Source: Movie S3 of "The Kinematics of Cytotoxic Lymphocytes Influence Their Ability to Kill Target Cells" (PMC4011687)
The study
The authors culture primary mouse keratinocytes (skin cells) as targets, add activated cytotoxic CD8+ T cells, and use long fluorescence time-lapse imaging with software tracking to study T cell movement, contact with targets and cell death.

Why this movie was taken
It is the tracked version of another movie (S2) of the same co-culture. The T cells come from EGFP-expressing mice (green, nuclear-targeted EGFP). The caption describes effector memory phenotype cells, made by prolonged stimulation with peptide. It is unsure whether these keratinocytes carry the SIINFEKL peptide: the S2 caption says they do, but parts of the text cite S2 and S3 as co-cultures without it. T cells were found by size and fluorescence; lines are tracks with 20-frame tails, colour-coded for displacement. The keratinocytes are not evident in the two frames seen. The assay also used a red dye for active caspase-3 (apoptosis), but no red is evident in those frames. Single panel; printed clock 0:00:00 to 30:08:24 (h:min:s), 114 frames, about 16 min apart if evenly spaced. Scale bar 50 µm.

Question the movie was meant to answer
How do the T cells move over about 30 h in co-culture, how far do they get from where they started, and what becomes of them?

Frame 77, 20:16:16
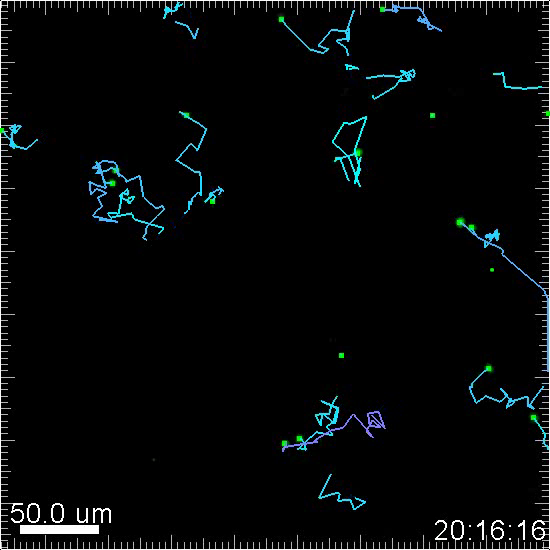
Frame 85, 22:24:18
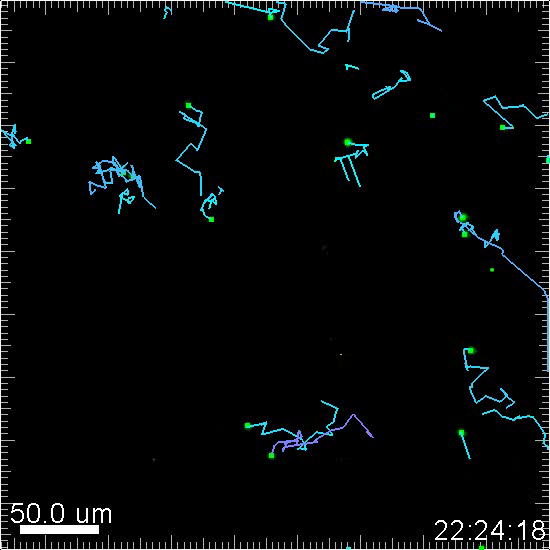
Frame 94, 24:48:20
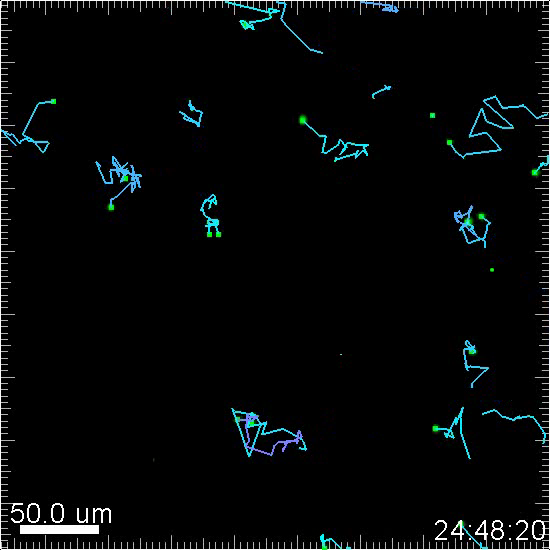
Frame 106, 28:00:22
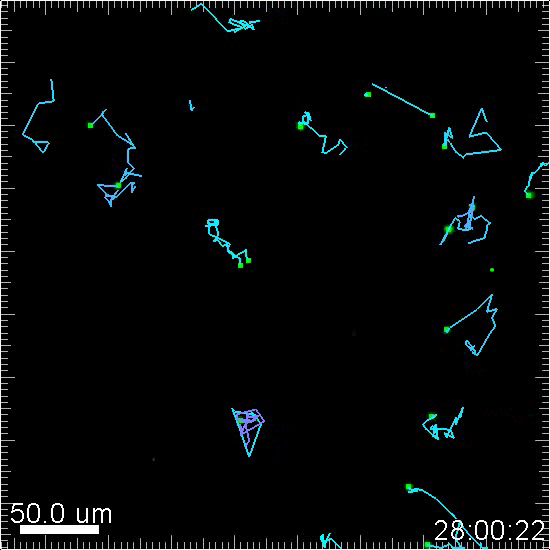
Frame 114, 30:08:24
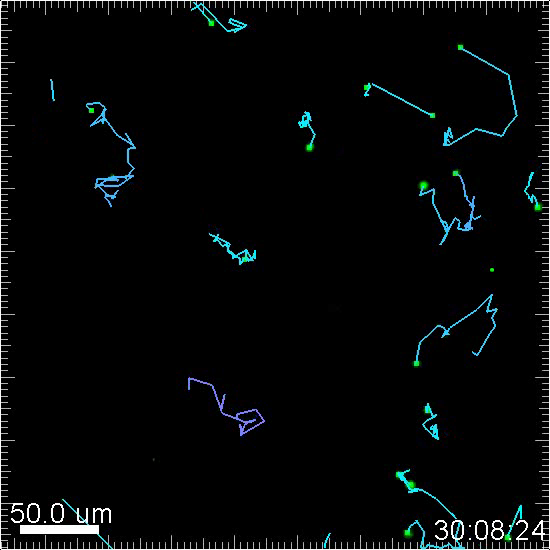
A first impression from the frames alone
One keratinocyte becomes caspase-3 positive within about an hour of T cell touch. S2, as noted, shows touch from about 24:16, caspase-3 from about 25:04 and brightening to about 27:12, while both T cells survive nearby; here the pair turns locally and later crawls away together. If caused by the T cell, this is rapid killing in a culture where a much longer contact failed, implying target or T cell heterogeneity. Two T cells close by raises the idea of cooperative hits. A spontaneous death is equally allowed by one event.

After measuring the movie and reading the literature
One skin cell dies soon after T-cell contact
One already rounded skin cell switched on a death marker about 50 to 65 minutes after a cluster of T cells touched its body, but this is one cell, a skin cell in another movie did the same with no live T cell touching it, and so the T cells are not shown to be the cause.

The event is real, but it is one cell. The tracked movie shows only T-cell nuclei; its untracked twin S2 shows the target, a round body with a long process. A pale green T cell, travelling with a brighter one and at least two small caspase-red bodies of T-cell size, reaches the rim at frame 92 (24:16), centres 14.4 µm apart. The bright ring collapses at frame 94. Background-corrected red stays at 1 to 5 through frame 94, then reads 15 at frame 95 (25:04) and 35 at frame 101, and persists. The lag is 48 to 64 minutes from touching the body, or up to about 110 if touching the process counts.

Cause is untested. It would need death rates in touched and untouched cells, known peptide status, a cell-type marker and perforin-deficient T cells; none is available, and my automatic red list cannot supply the rates.

Against T-cell killing: the cell had been round for at least 13 hours. In S5 one rounded cell turned red between frames 46 and 47 with no green cell touching it. S4, without T cells, also has some red onsets. In S2 another rounded cell had a T cell against it in most sampled frames for about 11 hours without turning red. A rapid touch-then-red event was seen in none of the four other fields opened, though S1 and S8 were only sampled.

For T-cell killing: the timing is tight, and the paper itself captions these movies as rapid contact-dependent death and says highly activated T cells can kill after short attachments.

Peptide status cuts both ways. The text cites S2 and S3 both as peptide-free and as efficient killing. Most S2 cells stay non-red at 30 hours, unlike the roughly 85% killing plotted with peptide in Fig 6B. But my mean T-cell displacement of 57 µm falls between the two conditions in Fig 6F, and T-cell counts fell from 26 to 11 as in the peptide condition. I leave it open.

If killing did occur, it was fast for this assay (average 21 h), but within the 1.8 +/- 1.5 h published for transformed fibroblasts, where additive hits are also described. A contaminating fibroblast, which the paper says dies without a lag, is not excluded. Cooperation is unsupported: only the smaller cell made first contact.

Judgement: background or pre-existing death 0.50, T-cell killing 0.35, the rest split among other rivals. The general idea is already in the source paper; only this cell's timing is added.

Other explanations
1. True contact-dependent killing (about 0.35, including a fibroblast target, which the paper says dies without a lag). For: timing, contact held f92-f99, captions, and the Discussion statement that short attachments kill when T cells are highly activated. Against: 1 event; rounded beforehand; mean 21 h in the paper's assay.
2. T cells drawn to a dying cell (about 0.08). For: rounding came first. Against: one T cell lingered nearby for hours and the pack moved both ways; attraction untested.
3. Cooperative hits (about 0.05). For: two green cells adjacent f94-f99. Against: only the smaller one reaches the rim at f92-f93; hits unmeasured.
4. Artefact or bleed from adjacent red bodies (about 0.02). Against: red fills the body for 20 frames.

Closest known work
Nearest: PMC4011687 (opened, source): states rapid contact-dependent keratinocyte death and short-attachment killing by highly activated T cells in this very movie. Left as new: only the timing for this one cell.
PMC5814191 (passages): same assay; <7% death without peptide or T cells; perforin-deficient contacts under 60 min without death; 13.3 h mean attachment before death of E7 keratinocytes.
PMC8410835 (passages): 1.8 +/- 1.5 h lag from T-cell binding to death of transformed fibroblasts, and additive hits by several T cells; covers the lag and cooperation ideas in other cells.
PMC5520949 (passages): same assay with IFN-gamma; no such single event in the passages read.
PMC7386628, PMC7793284: abstracts only, multiple-hit models.

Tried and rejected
Red as artefact: rejected. Red before contact: none in f84-f91.
Touched/untouched rate: not obtainable; a check's list mixes cells entering already red, threshold flicker and clusters, and its green cut-off misses pale T cells (21.3 µm where a check gives 14.2 µm at f95).
Bottom-right S2 red cells entered already red; the mobile red/white cell was red by f10.
Displacement as a peptide test: 32 links of at least 20 frames, mean 57, median 48 µm; inconclusive, with automatic linking and no manual correction.
S1: the attached target rounds by about 22:30 and shows clear red only later, on sampled frames, after many hours of contact; another round cell turns red between 20:15 and 24:45 with no green contact on the sampled frames. S8: no fast event on the sheet.

